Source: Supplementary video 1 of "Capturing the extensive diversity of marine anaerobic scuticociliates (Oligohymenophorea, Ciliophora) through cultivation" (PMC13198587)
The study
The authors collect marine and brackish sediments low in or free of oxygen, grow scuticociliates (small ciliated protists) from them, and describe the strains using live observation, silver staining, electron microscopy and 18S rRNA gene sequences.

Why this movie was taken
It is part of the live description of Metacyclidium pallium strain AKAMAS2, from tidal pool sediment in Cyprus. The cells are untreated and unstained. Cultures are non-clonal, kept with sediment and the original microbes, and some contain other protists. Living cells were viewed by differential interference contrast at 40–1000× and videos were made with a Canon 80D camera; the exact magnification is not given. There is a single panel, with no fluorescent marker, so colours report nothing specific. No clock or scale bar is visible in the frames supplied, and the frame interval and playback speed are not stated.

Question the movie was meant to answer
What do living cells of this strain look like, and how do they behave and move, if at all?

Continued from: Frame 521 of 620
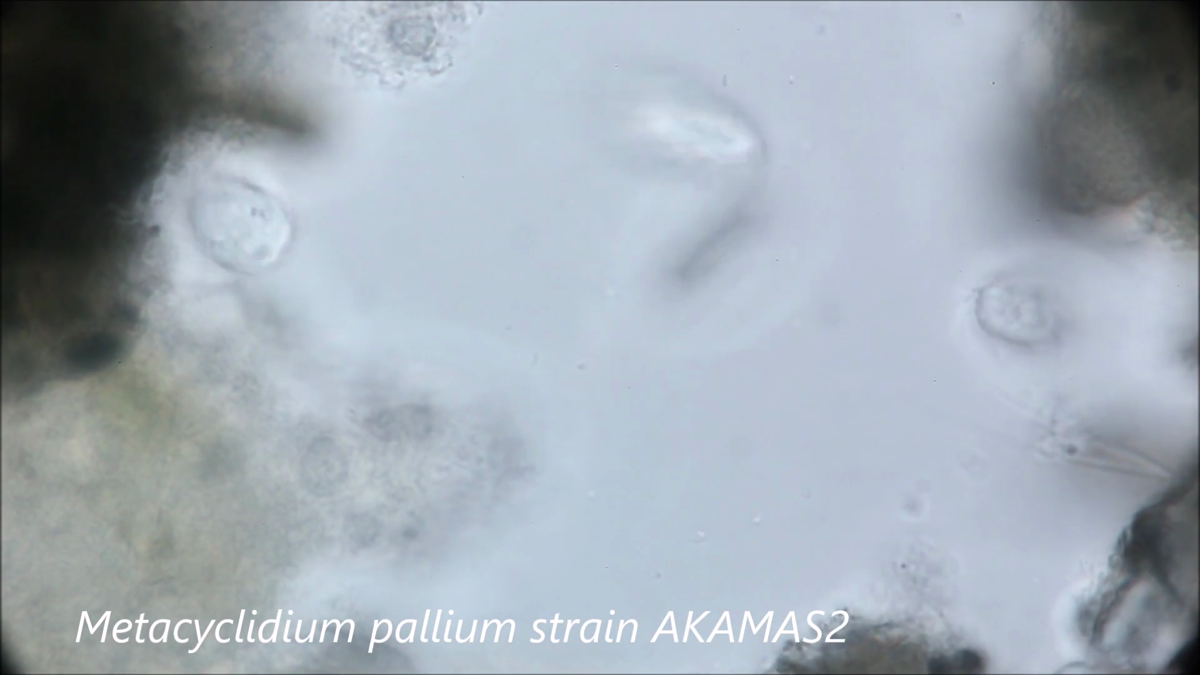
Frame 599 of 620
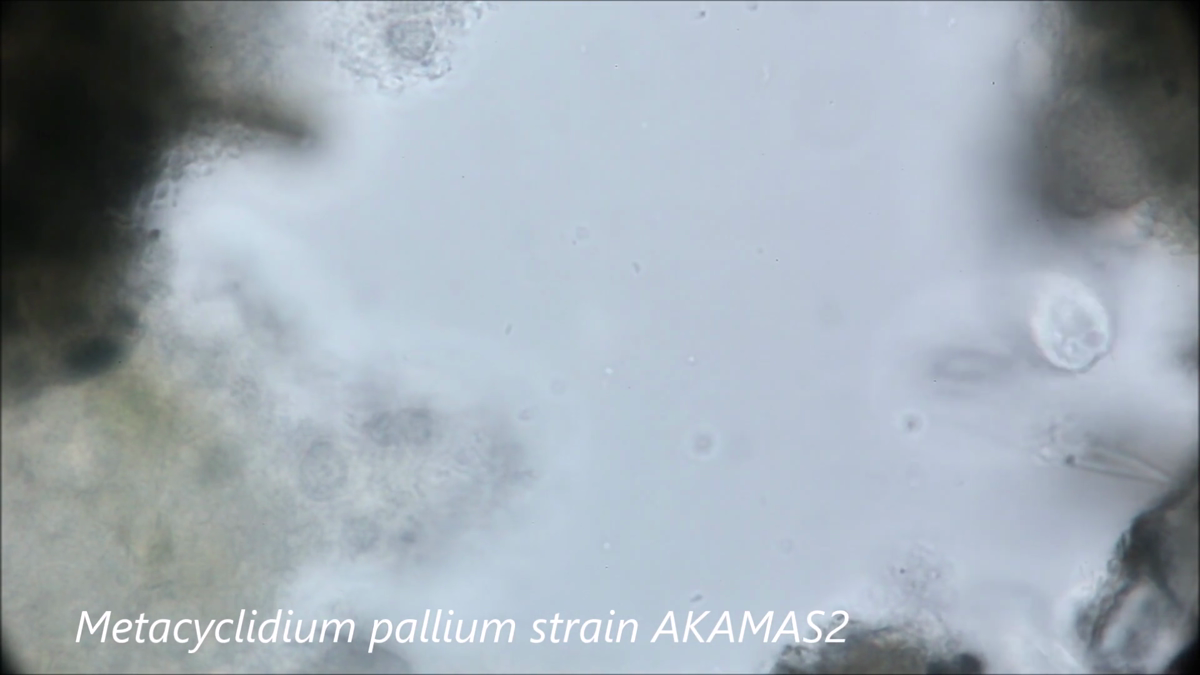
One ciliate keeps its place near the far sediment while its open-water neighbour stops wobbling and swims away, so a cell can switch from station keeping to running. The open-water cell makes about three more wobbles on its spot. Two blurred swimmers then pass close by, and soon afterward it runs off with its narrower pole leading, leaving the view within a few frames. The coincidence does not show that they disturbed it. The cell by the sediment shifts only about a third of a body length as its tilted, granular outline becomes a blurred, slender one, probably by levelling and changing depth. Holding station this long would suit filter feeding, but I cannot see a spread paroral membrane or particle capture. Two specks below it drift sideways, the nearer one farther; a feeding current is possible, but so are weak flow or self-propelled specks.

The two passing swimmers come from the biofilm, where the first cell is joined by a second. Both turn there for some frames, then cross the gap one after the other. They arrive beside the remaining station keeper, where one tips nearly end-on by the upper grain and the other shows clear, round inclusions, probably food vacuoles. The central gap is then empty. The broad, tipped cell now there may be one of these two; one of its clear vesicles could be a contractile vacuole. Their closeness shows neither contact nor conjugation.

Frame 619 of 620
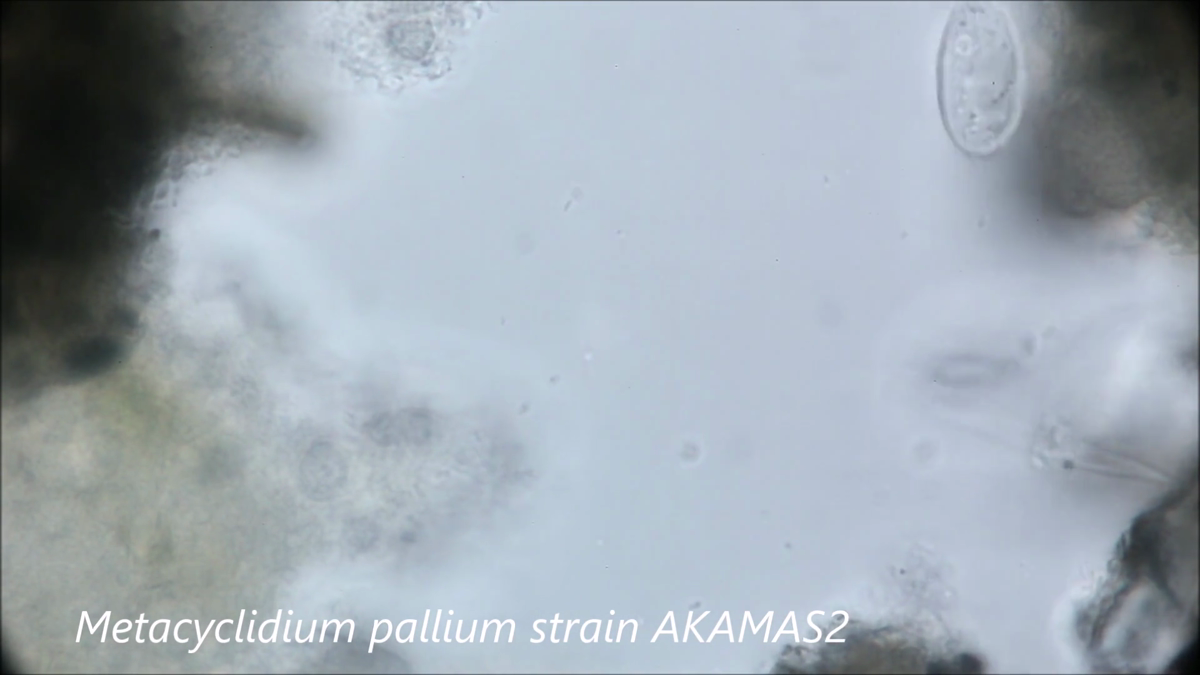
One ciliate switches from a run to a near-standstill while its neighbour keeps hovering, so these cells change swimming mode independently. The broad, tipped cell levels out and runs along the far sediment for about one and a half body lengths, mostly in the first half of the interval. It then rises into focus and barely moves, probably as its ciliary thrust falls or becomes balanced. Another blurred swimmer passes near the lower sediment.

The stopped cell gives the clearest interior view so far: a rounded oval holding small vesicles, probably including food vacuoles, and a curved, uneven line along one side. The line could be the oral groove or folded paroral membrane, but a surface ridge would look similar. No membrane is visibly spread.

The hoverer has barely shifted. Two small rods beside it, probably bacteria, edge closer, but the speck below moves away and blurs. These mixed paths weaken the feeding-current reading, and no capture is visible.

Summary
These ciliates probably swim by beating their body cilia, which are not resolved here. Each cell switches between runs, near-in-place turns and station keeping. One granular cell stays within about a body length of the strand from frame 1 to about 103, then swims off. The view then glides along the gap and back (155–281), so the sparse ciliates at frames 255–271 are no response. A cell parks against the floc (about 289–309), backs out and leaves. By frame 413 five cells share the view; at 419–421 some run while neighbours nearly stop, and headings cross, so bulk flow cannot explain the movement. By frame 441 most cells have faded, partly by changing depth. After a cut at 443, one open-water cell wobbles about a spot with a cycle near 12 frames, then runs off (567–573). Another holds station to the end, and two cells cross to it from the biofilm. Station keeping and rounded inclusions fit filter feeding on bacteria, but no capture or confirmed spread paroral membrane was seen. In a companion movie of another scuticociliate strain, resting cells show long erect cilia and one a bulging oral veil; magnification may differ. Real times are unknown.

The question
The movie answers the question partly. It shows motility clearly: runs (frames 365–367, 419), pivoting (27, 281), backing out of a crevice (307–311) and station keeping (1–103, 457–565, 443–619). Living cells are oval, roughly twice as long as wide in side view, with lengthwise ridges that probably carry ciliary rows (177, 353, 421). A near-circular, scalloped end-on profile (365, 427–429) argues against strong flattening. The broad pole is probably posterior: it can carry a thin thread, probably a caudal cilium (299–309, 481, 493, 541), and a clear vesicle that may be a contractile vacuole. Clear inclusions, probably food vacuoles, show well at 569 and 619. A thin flange (151) and a curved line (619) may belong to the oral apparatus. Nucleus, vacuole pulsation and feeding remain unresolved. Without scale or frame rate, absolute size and speed cannot be measured. In a mixed culture, identity rests on the label and similar shape.

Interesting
1. The open-water cell (457–553) wobbles regularly about its rear, where a thin thread is attached. The rhythm and pivot are measured, so I am confident of them. Whether the thread anchors the cell or merely trails, and whether the wobble aids feeding, is unknown. High-speed imaging of the thread's far end, with fluorescent bacteria, would test both.

2. A ciliate probably keeps station beside the strand for most or all of the movie. A dark streak there shifts only about a quarter of a body length from frame 1 to 441, and a resolved cell occupies the same place after the cut (443–619). Confidence is moderate, because the spot was out of view at 165–273 and the streak itself is blurred. Continuous focal stacks would settle identity; oxygen microsensors and bacterial mapping would test why the spot is used.

3. A round granular body (177–271) and an oval body in the floc (281–619) stay with their sediment while ciliates come and go. They could be cysts, other resting protists or debris, so confidence is low. Long time-lapse, cyst-wall staining and single-cell 18S sequencing would distinguish these.

